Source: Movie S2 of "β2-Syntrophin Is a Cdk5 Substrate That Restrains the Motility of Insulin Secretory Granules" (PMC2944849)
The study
The authors work with INS-1 cells, a rat insulinoma line that secretes insulin. They study β2-syntrophin, an adaptor protein of the cell cortex that binds the granule membrane protein ICA512 and, through utrophin, actin. They test whether its level and phosphorylation affect insulin granules and insulin secretion.

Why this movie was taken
It is the GFP-β2-syntrophin example; a companion movie shows cells with GFP alone. The cells stably express the granule cargo chromogranin B fused to mRFP1 (CgB-mRFP1), which marks granules, and transiently express GFP-β2-syntrophin. They are at rest (0 mM glucose, 5 mM KCl), at 37°C. Imaging is by TIRF microscopy, which shows only about the 200 nm nearest the plasma membrane. Left panel: merge, GFP green and mRFP1 red, with automated granule tracking drawn on top (apparently the cyan circles and lines). Middle: GFP signal alone. Right: mRFP1 signal alone. Methods give 0.14 s per frame; the printed clock runs from 0 to about 2 min 38 s. Scale bar 5 µm.

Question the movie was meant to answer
How many granules are seen near the plasma membrane of a resting cell expressing GFP-β2-syntrophin, and how do they move?

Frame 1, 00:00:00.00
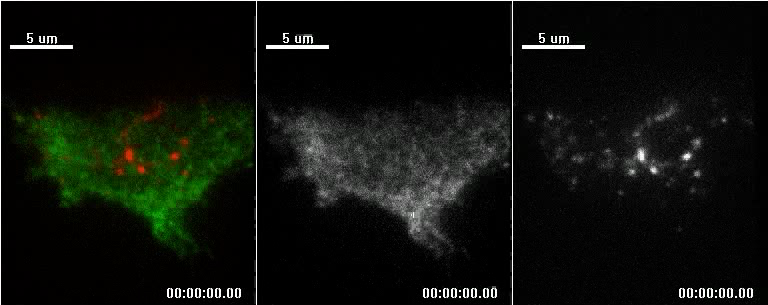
This INS-1 cell shows insulin granules lying close to its adherent plasma membrane. In β cells an actin-rich cortex is thought both to tether granules there and to limit their access to the membrane, although recent work questions the barrier role (PMC10641669). β2-syntrophin is proposed as part of the tether: from other work, it binds the cytoplasmic tail of ICA512 in the granule membrane and reaches actin through utrophin. Its phosphorylation is thought to tune this grip, and stimulation to loosen it. Without glucose and at low potassium, K-ATP channels should keep the cell hyperpolarized and calcium low, so little regulated exocytosis is expected. The experiment asks whether extra β2-syntrophin changes how many granules sit at the cortex and how freely they move.

GFP-β2-syntrophin already lines the whole adherent footprint in a fine mottle, denser along one margin and into a tapering protrusion, as expected for a cortical adaptor, though closer membrane contact there could add to the signal. CgB-mRFP1 marks a handful of bright granules in the central footprint and perhaps twenty or more fainter ones, probably deeper in the evanescent field or carrying less cargo. The protrusion is nearly empty of granules despite its abundant syntrophin, so the adaptor alone does not dictate where they gather. A curved, elongated CgB structure may be a row of granules or a tubular carrier. One frame cannot show whether any are tethered.

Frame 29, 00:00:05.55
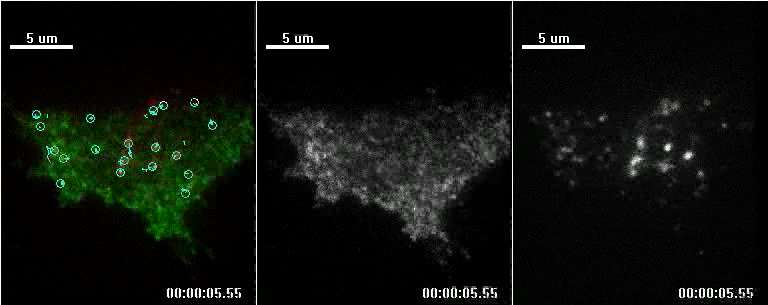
The resting cell keeps most of its granules confined at the cortex while a few remain mobile. Most of the nearly twenty tracked granules only jitter around their starting points, as expected if tethers or the actin mesh cage them, though syntrophin's own part cannot be read from this. One central granule shifts sideways by almost 1 µm, then stays nearby, and some near the side margin wander. Another CgB-mRFP1 granule appears in the central footprint by about 4 s and brightens, probably approaching the membrane from deeper cytoplasm. A fainter neighbour drops out of tracking. Withdrawal or a missed lateral move could explain its loss, and no clear release is seen.

The elongated CgB structure breaks into puncta at its outer end while a fainter arc still runs on toward the centre, so a granule row and a tubule tilting partly out of the field both remain possible. GFP-β2-syntrophin stays cortical, and the protrusion keeps its signal out to the thin tip, so the membrane there holds its contact with the glass over these seconds.

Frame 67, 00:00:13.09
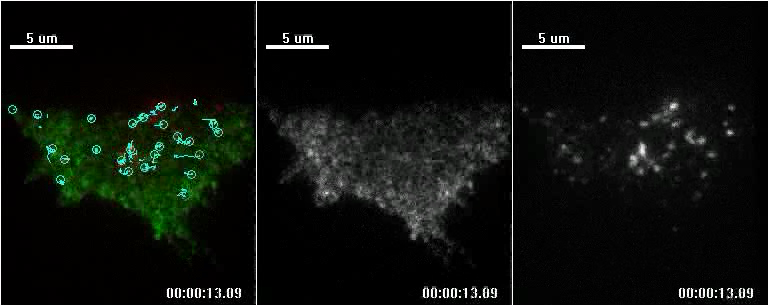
Confinement still dominates, but individual granules can leave their cages even without stimulation. Left-side granules barely leave their starting points, while one bright central granule drifts slightly until about 10 s, then covers over 1 µm toward the side margin by 11.9 s. Such a mostly straight burst after confinement suggests untethering and motor transport, probably on microtubules. Its CgB-mRFP1 signal is much dimmer by 13 s, and its bright neighbour faded without travelling far. Both may have retreated from the membrane; no release cloud is visible, though brief fusion could be missed. Tracked granules rise modestly to over twenty, so arrivals or better detection offset losses.

The curved CgB structure becomes a nearly continuous arc by about 7.5 s and stays so until about 12 s before resolving into puncta. Several tracks align along its outer part, so a tubule or carriers sharing a cytoskeletal path both fit.

GFP-β2-syntrophin stays cortical without obvious clearing around the moving granule. The protrusion's thin tip dims near 10 s and recovers within about 2 s, a short loss of membrane contact or a brief retraction.

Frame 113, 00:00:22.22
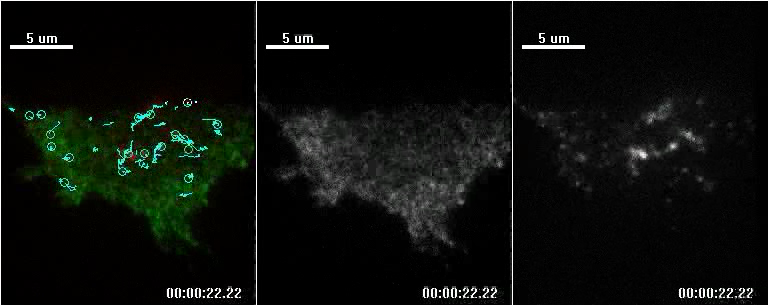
The resting cell still holds most granules near fixed cortical positions, but those it shows at any moment keep turning over. Many tracks remain compact while active tracks fall from just over twenty to about eighteen. Part of that is probably detection, since CgB-mRFP1 weakens across much of the field near 20.6 s and then partly recovers.

One granule beside the left-hand lower margin is conspicuous at 17.5 s, leaves a short sideways track and is much fainter by 19 s. This looks like a brief visit that failed to establish a stable hold, though withdrawal and fusion cannot be separated.

In the central and right-hand footprint, tracks lengthen along a diagonal strip with repeated small reversals, favouring intermittent motor transport or a shifting actin cage over simple outward delivery. Central CgB puncta form an elongated chain by 22 s, so clustering or tubular carriers remain possible.

GFP-β2-syntrophin stays spread along the cortex, with no lasting gap where granules move.

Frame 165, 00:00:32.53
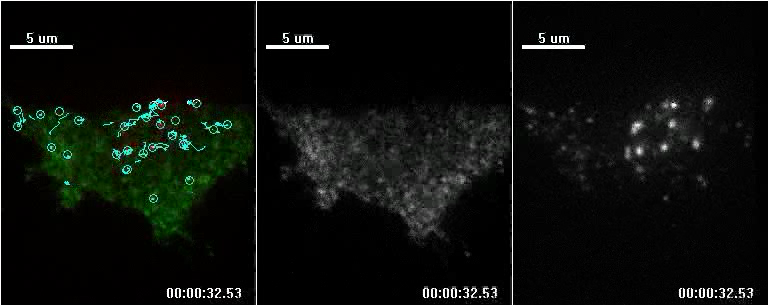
The resting cell is gaining detectable granules at its cortex: active tracks rise from about eighteen to about twenty-five. Central CgB-mRFP1 also resolves from an elongated chain into separate bright puncta, which supports clustered granules over one stable tubule, though carriers could have divided. A diffuse CgB patch beside the central granules persists from about 24 to 27 s, then weakens as puncta become distinct nearby. That is too slow for a typical release cloud and probably reflects granules rising from deeper cytoplasm.

One bright central granule holds its position until about 27 s, follows a curved path of roughly 1 µm by 29 s, then stays put through 32 s. This hold, run and hold suggests release from one cage, probable motor transport, and recapture at another site. Left-side tracks mostly stay compact, and a faint granule settles near the protrusion's base.

GFP-β2-syntrophin shows no matching local change, so the granule need not carry or clear visible syntrophin to move.

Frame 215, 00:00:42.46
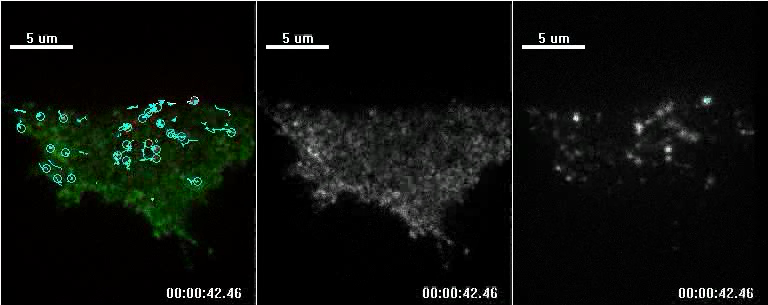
The resting cell briefly enlarges its shallow granule pool, then lets it fall back: active tracks climb from about twenty-five to the high twenties by 33 s, stay there until 38.5 s, then drop within half a second to about twenty-four and remain near that number. CgB-mRFP1 also dims across the footprint from about 38 to 40 s, so part of the drop may be detection. The faint granule I described as settling near the protrusion's base is lost by 35.7 s, so it only visited briefly. Granules also gather at the lower left margin, some staying only seconds.

One central granule brightens to about 35.7 s, then fades with little sideways movement, probably by moving toward the membrane and back. Fusion remains possible, but no release cloud is visible.

By 41–42 s, central CgB-mRFP1 again forms elongated segments, now along two diverging lines. Sharp granules elsewhere argue against simple defocus, so my support for separate clustered granules was too strong; tubular carriers or granules sharing cytoskeletal tracks remain possible.

GFP-β2-syntrophin stays cortical, and the protrusion's thin tip becomes visible again, consistent with reversible membrane contact or extension.

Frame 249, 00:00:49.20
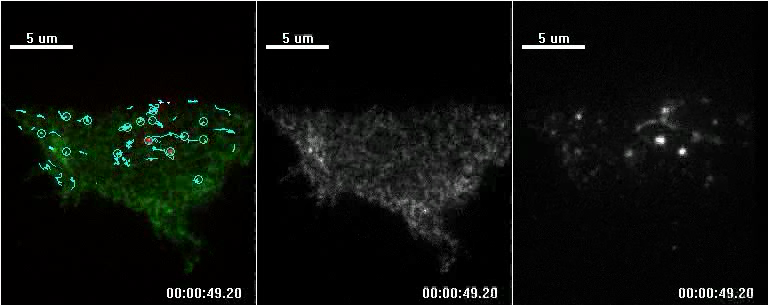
The resting cell loses shallow granules faster than it replaces them. Active tracks fall from the mid-twenties to about fifteen, with losses at the lower left margin and in the central cluster. Retreat or dimming below detection is likelier than wholesale fusion; no release clouds are visible.

Meanwhile two central granules run, then settle. One is tracked about 1.7 µm toward the footprint's centre, mostly between 44 and 46.4 s; the other covers about 1.5 µm the opposite way by 46.8 s. Opposite directions favour motor transport over cell drift. Both then slow and their CgB-mRFP1 brightens, consistent with recapture closer to the membrane, though tethering by syntrophin is not shown.

Beside them, elongated CgB segments resolve into a thin, nearly continuous curve by 49 s, which strengthens the case for a tubular carrier.

GFP-β2-syntrophin fills the formerly patchy protrusion out to its tip, so cortex is advancing or re-adhering there, still without obvious granule recruitment.

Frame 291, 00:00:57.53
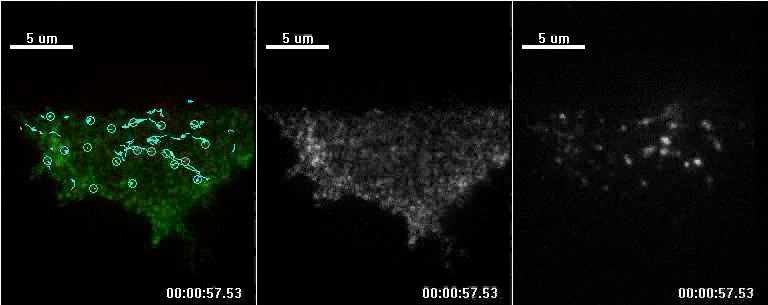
The resting cell rebuilds its shallow granule pool and redistributes granules in both directions. Active tracks rise from about fifteen to about twenty. One faint granule detected in the lower central footprint near 53 s barely moves afterward, consistent with capture, though not necessarily by syntrophin.

A pair of granules appears near the right-hand lower margin by 50.8 s. One appears to move about 2 µm toward the centre over roughly 6 s, while another stays near the margin. From about 55 s, the bright central granule that had recently settled runs about 1.5 µm the other way, along nearly the same diagonal. Its hold was temporary, and opposing runs on one path suggest motors on a shared microtubule or bundle.

The curved CgB-mRFP1 structure breaks into puncta and short segments within seconds, so I overstated the tubule case. GFP-β2-syntrophin fades from the protrusion's tip while its base persists, so the earlier extension or re-adhesion was not sustained.

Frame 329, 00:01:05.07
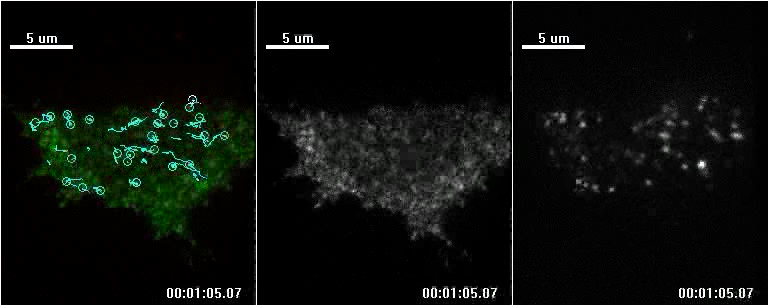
The resting cell now shows more shallow granules than it loses: active tracks rise from about twenty to the mid-twenties, reversing the dip near 49 s, which looks more like fluctuating turnover than steady depletion. Three granules line the lower left margin by the end. The earlier occupants there had been lost by about 61 s, so the margin is probably resupplied and does not hold a fixed set.

The bright central granule finishes its diagonal run within about 3 s, then barely moves for 5 s while CgB-mRFP1 stays strong, consistent with renewed caging or capture close to the membrane. Another is tracked about 1.5 µm toward the right-hand margin, fastest near 63 s, then pauses; that burst again suggests motor transport. Many left-side granules still only jitter.

One granule sits just beyond the upper GFP edge, perhaps in a neighbour lacking GFP-β2-syntrophin, so the tracked total may include another cell. Syntrophin itself stays cortical, without lasting clearing at arrivals.

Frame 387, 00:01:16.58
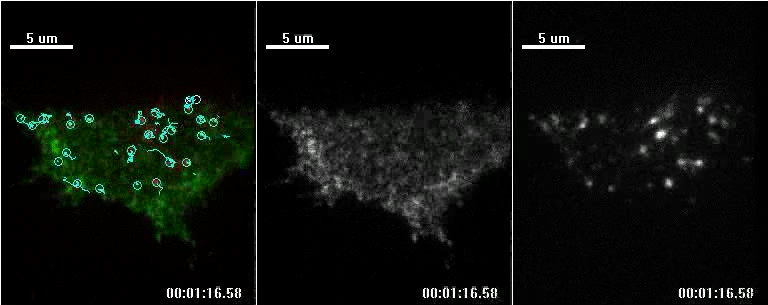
The resting cell keeps its shallow granule pool near its previous size by replacing granules: active tracks dip from the mid-twenties to about twenty near 73 s, then recover. One of the three granules at the lower left margin is lost by 67 s, while two remain there. A new one, detected in the lower central footprint at 74.6 s, shifts almost 1 µm inward and brightens within 2 s.

Another granule runs about 2 µm along the curved central path, then stops by about 70.6 s near the bright granule held there since its own run. Repeated use of this route strengthens the case for motor transport on a shared microtubule. CgB-mRFP1 briefly bridges the two, perhaps through a third granule or a short tubule.

A central granule brightens strongly in place by 70.6 s, then stays bright, consistent with moving closer to the membrane while still caged. GFP-β2-syntrophin shows no matching enrichment or clearing, so its part in the holding remains unproven.

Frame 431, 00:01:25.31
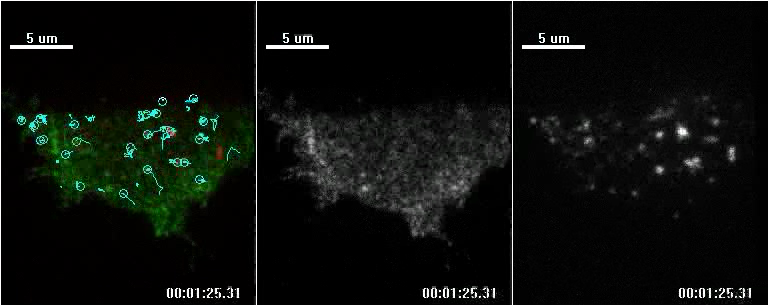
The resting cell again turns granules over instead of holding a fixed set: active tracks dip from about twenty-four to the high teens near 79 s, then partly recover. The lower central granule extends its inward run by about 1 µm, stops by 79.4 s and barely moves for 6 s. A newcomer near the lower margin moves inward more than 1 µm by 84.1 s, then pauses. Both fit motor transport followed by caging.

The central granule that had brightened in place fades to a quarter of its brightness by about 80 s; a weaker one is tracked there from about 82.5 s, so its hold near the membrane was temporary. Retreat and return, or replacement, fits better than fusion, as no release cloud is visible. Its neighbour brightens abruptly by 85.3 s, probably nearing the membrane or overlapping another granule.

The pair at the end of the curved route looks like one spot from about 79 to 82 s because the newer granule dims out, while the one held since its diagonal run stays bright. The newer one is visible again by 84 s, so the two had not merged. At the right margin, CgB-mRFP1 becomes elongated, possibly a tubule or two granules.

GFP-β2-syntrophin appears in fine extensions at the upper left margin from about 80 s, suggesting cortex spreading or re-adhering.

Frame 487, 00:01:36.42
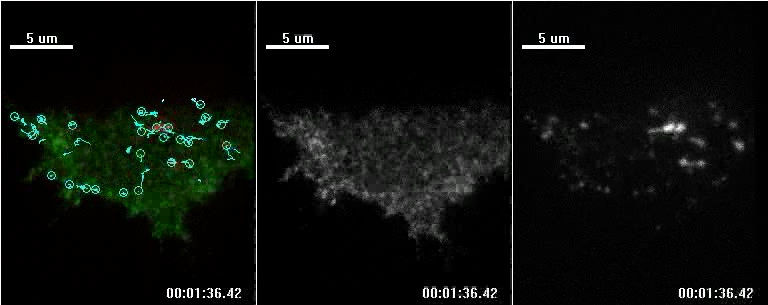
The resting cell now gathers granules at its lower margin, where tracked granules go from two to six while the total rises only slightly, to about twenty-four. Most then barely move, including the newcomer that had paused there, which holds for about 11 s. This suggests a local holding site, perhaps denser cortical actin, but GFP-β2-syntrophin shows no matching enrichment, and its fine upper-left extensions fade by about 90 s.

The granule that had run inward and stopped reverses toward this margin, covering about 1.3 µm by 90.9 s, then drops out of tracking. A granule is detected at the end of that path by 96.4 s, possibly the same one. Such a retraced route fits opposing motors on one microtubule.

From about 94 s, central CgB-mRFP1 draws out from a compact cluster into a bright bar with a tail, over 2 µm long, so granules are lining up there or a tubular carrier is rising into view. The pair on the curved route moves apart to about 1.4 µm by 88.9 s, then holds, with CgB-mRFP1 between them, so a tubule or a third granule remains possible. The elongated right-margin structure vanishes by 87.3 s, and a left-margin granule brightens then dims by 90.9 s. Both probably retreated; no release cloud is visible.

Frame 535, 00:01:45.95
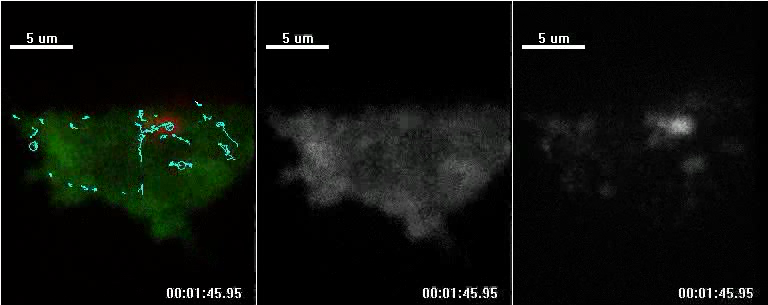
The resting cell shows fewer granules well before the final frame: active tracks fall from about twenty-four at 1:37 to about ten by 1:42.8. Both labels lose some sharpness over the same seconds, so slight focus drift probably adds to any real retreat of granules. The further drop to three tracks at 1:45.9 is different, because both labels blur together. That is loss of focus, so the broadened central CgB-mRFP1 glow is not evidence of a release cloud.

Before this, one central granule moves about 1.5 µm along a nearly straight path toward the bright cluster, mostly by 1:39.6, then slows. Probable microtubule transport therefore continues at rest. The lower margin loses tracks stepwise, from six to two by 1:42.8, so my holding site there was mostly transient. In the pair below the cluster, one granule closes on the other to about 1 µm by 1:44.4.

The protrusion's thin tip reappears from 1:39.6 to 1:44.4, consistent with renewed extension or adhesion.

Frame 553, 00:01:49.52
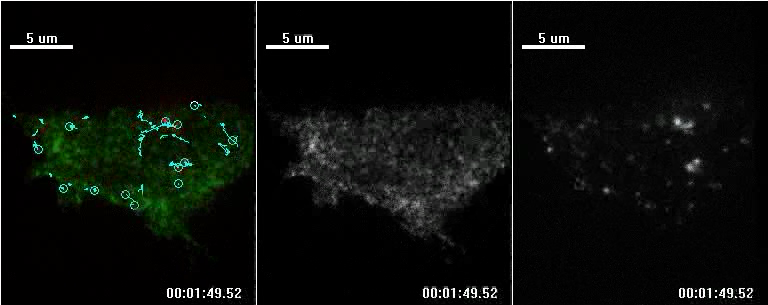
The resting cell kept much of its remaining granule pool through the blur: both labels sharpen together by 1:47.1 and tracking returns to about ten granules, matching the count before focus failed. The rise to about thirteen by 1:49.5 is still well below the earlier mid-twenties although sharpness is restored, so the loss before the blur was probably partly real retreat, though the tracker may not have recovered every granule.

Many recovered granules barely move, including two at the lower margin and the close pair below the central cluster, which now lie about 0.7 µm apart. Two more are tracked near the protrusion's base by 1:49.5.

The central CgB-mRFP1 cluster first appears as a bright bar about 1.5 µm long, then shortens and dims by 1:48.7 and looks like adjacent puncta at the end. Overlapping granules parting or a tubule tilting away both fit; no spreading release cloud is seen.

GFP-β2-syntrophin regains its cortical mottle and marks the thin protrusion tip throughout, so that extension persisted.

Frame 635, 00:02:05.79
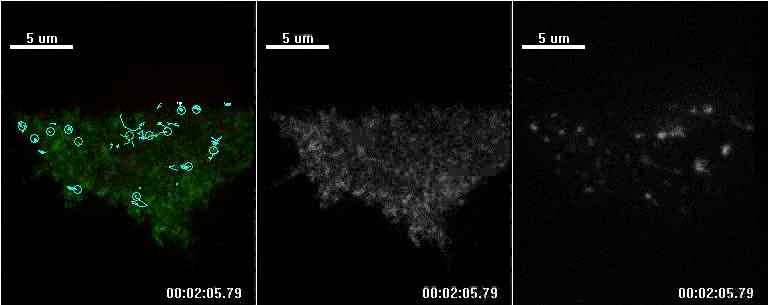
The resting cell only partly rebuilds its shallow granule pool: active tracks rise from thirteen to about eighteen by 1:57.5, then slip back to about fourteen, still below the earlier mid-twenties. Part of the gain may not be this cell's, since up to four nearly immobile granules line up at or just beyond the upper GFP edge, strengthening the neighbour possibility.

Two central CgB-mRFP1 granules become very bright at 2:00.6, one after about 1.6 µm along a curved path. They dim within 2.4 s, brighten again near 2:04 and dim once more by the end. Such repeated swings, without a release cloud, fit granules moving up and down within the evanescent field better than fusion, which would not reverse.

Near the protrusion's base, one granule makes an excursion of just under 1 µm toward the base and returns within a few seconds, consistent with opposing motors or an elastic tether. Several left-margin granules and the spot below the cluster hold throughout.

GFP-β2-syntrophin stays cortical. The protrusion's tip tapers, then its thinnest part fades by the end, while a thin extension appears at the left margin, so the cell edge keeps remodelling.

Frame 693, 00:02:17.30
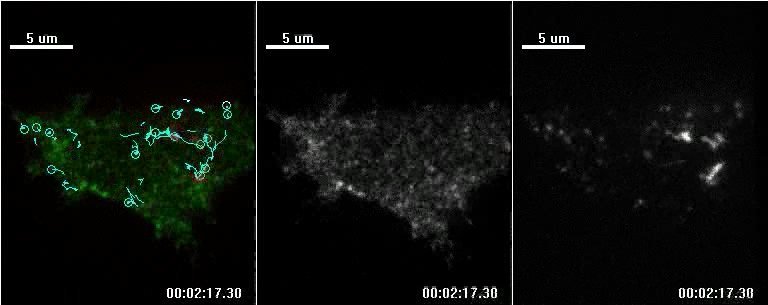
The resting cell keeps its granule count near 15 tracks but now concentrates its brightest CgB-mRFP1 toward the right-hand side. One carrier leaves the right margin after about 2:09 and moves roughly 3 µm inward in 4 s, among the longest trips so far. By 2:11 it is already drawn out to about 1.6 µm along its path, before it reaches the granule long held below the cluster, and there it stops as a bright bar almost 2 µm long. That shape in transit favours a tubular carrier or linked granules over chance contact with the held granule. In the last 2 to 3 s a central granule heads over 1.5 µm the other way, toward the right margin. Such long, directed runs suggest microtubule motors, while several left-side granules stay caged.

At the lower left margin, one granule brightens in place from 2:09.4, then fades by 2:13.3. A bright granule appears less than 1 µm away by 2:15.7 and begins to move along the margin. If it is the same one, the loss was a retreat; fusion stays possible, but no release cloud is seen.

GFP-β2-syntrophin strengthens in the protrusion's tip between 2:11 and 2:17 and spreads into an upper-left extension. Its foci along the lower left margin flash at 2:17.3, too briefly to show remodelling. None of these changes gathers tracked granules.

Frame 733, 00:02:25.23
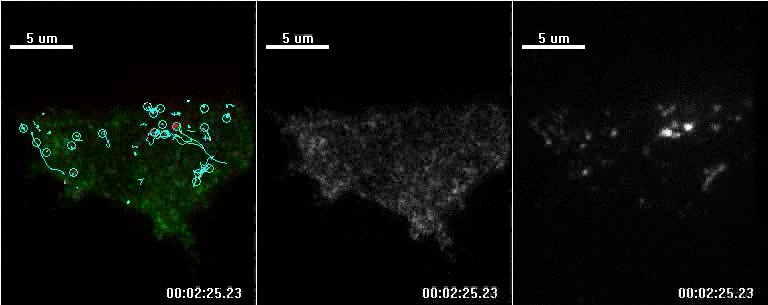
The resting cell keeps cycling granules between holding and running: active tracks rise from about sixteen to just over twenty by 2:21, dip to twelve near 2:22.9, then recover to about twenty as granules reappear on the left and around the central cluster. One left-side granule follows the cell margin away from the lower edge for about 3 µm by 2:21.7, slowing for a second or so near 2:19.5 and then speeding up, which suggests interrupted motor transport.

At 2:19.7 the central cluster stretches along the diagonal route, and by 2:20.1 a CgB-mRFP1 granule has separated from its end. It passes the top of the bright bar and reaches the right margin by 2:22.1, about 2.6 µm in 2.4 s, close to the speed of microtubule-based granule runs in other INS-1 cells at low glucose, about 1.2 µm/s (PMC4195697). The bar itself dims to a thin, continuous line over 2 µm long, which favours a tubular carrier. Meanwhile, the central signal compacts, leaving two bright granules almost 2 µm apart that barely move for 4 s, consistent with caging.

GFP-β2-syntrophin withdraws from the upper-left extension by about 2:20.5, so the spreading there lasted some 10 s, perhaps as changing membrane contact.

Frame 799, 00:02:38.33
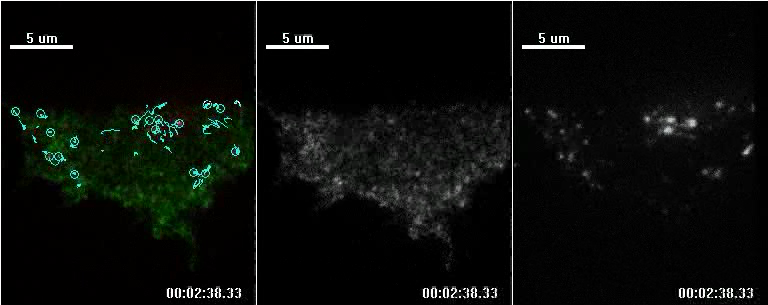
The resting cell ends the recording still cycling granules at its cortex: tracks peak near twenty-five at about 2:27, slip to seventeen by 2:32.5, recover to about twenty, and end at about eighteen. The two central granules I called caged give way within seconds to a shifting CgB-mRFP1 cluster. It sends a short tail toward the protrusion by 2:34, then resolves into about five puncta by the end, with no spreading release cloud. Granules regrouping or rising from deeper cytoplasm fits best.

The thin line below the cluster shortens from about 2:29.6 and ends as two puncta roughly 1 µm apart, so I again favoured a tubule too strongly. A bright granule appears at the right margin by 2:34 without a visible approach track and stays about 4 s, probably after arriving from depth. One lower-left granule barely moves throughout.

GFP-β2-syntrophin remains cortical and marks a thin protrusion tip. Overall, roughly 15–25 granules are usually tracked, mostly confined with occasional directed runs; only comparison with GFP-alone cells can assign that restraint to syntrophin.

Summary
The resting INS-1 cell holds insulin granules close to its adherent membrane. From other work, β2-syntrophin links granule ICA512 to actin through utrophin. GFP-β2-syntrophin lined the footprint throughout, in a fine mottle with no lasting clearing at moving granules.

Most tracked granules jittered in place, as expected for tethering or caging. Others held, ran and held again: a central granule ran about 1 µm between 27 and 29 s, another about 1.5 µm from 55 s, and an elongated carrier moved about 3 µm in 4 s after 2:09. Opposing runs along shared paths suggest microtubule motors; in other INS-1 cells at low glucose, 12% of granules made directed runs, and depolymerizing microtubules cut these fourfold (PMC4195697).

The visible pool turned over. Tracks stayed in the high twenties from 33 to 38 s, fell to about fifteen at 49 s, recovered to the mid-twenties by 1:00, and dropped to about ten at 1:43. A brief focus loss at 1:46 cut them to three. They then ran mostly between twelve and twenty, with short peaks above twenty at 2:21 and 2:27, ending near eighteen. Both labels dimmed over the recording, so bleaching may lower the later counts. No release cloud was seen, though brief or unlabelled fusion could be missed. The thin protrusion repeatedly faded and reappeared.

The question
The movie answers this well for one cell. Outside the focus loss, the tracker showed a median of about 20 granules at once and usually 12–26: twenty-six at 32.5 s, twenty-five at 1:16.6, thirteen at 1:49.5 and about eighteen at 2:38.3. Faint granules may be missed, and a few at the upper edge may belong to a neighbour. At least four in five tracked stretches stayed within 1 µm of their start, and only a few per cent exceeded 2 µm, usually as runs between pauses.

In the companion GFP-alone movie, about 50 granules (42–59) are tracked at once in a clearly smaller footprint, and they shift slightly farther over 5 s (median about 0.27–0.31 µm, against 0.22–0.23 µm here). Fewer, slightly less mobile granules with GFP-β2-syntrophin would fit tighter restraint, but this is one cell each, crowding inflates the apparent movement in the control, and cell thickness, label level or tracker settings could explain the difference in number.

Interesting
1. The protrusion kept abundant GFP-β2-syntrophin but almost no granules, from 0 s to the end. Syntrophin may need ICA512, utrophin or microtubule delivery to gather granules there. I am fairly sure of the pattern but unsure of the cause, since the protrusion may be too thin. Imaging tubulin, actin and utrophin together, and measuring cell height, would test this.

2. Granules reused curved and diagonal routes in both directions, with runs and stops (about 44–76 s; inward from the right margin at 2:09–2:13, outward from the centre at 2:15–2:22). Shared microtubules with opposing motors and cortical recapture could explain this. I am moderately confident. Tubulin labelling, nocodazole and motor inhibition would test transport, while latrunculin would test caging.

3. CgB-mRFP1 repeatedly formed elongated segments, then resolved into puncta (0–13 s, 42–58 s, 1:34–1:49, 2:17–2:38), and at 2:11–2:13 one travelled while already about 1.6–1.9 µm long. They could be tubular carriers or granules crowded or linked on one track. I am unsure, having changed my reading several times; movement as one body is the best evidence for a single carrier. Super-resolution TIRF, correlative electron microscopy or photoactivating one end would distinguish a continuous lumen from separate granules.

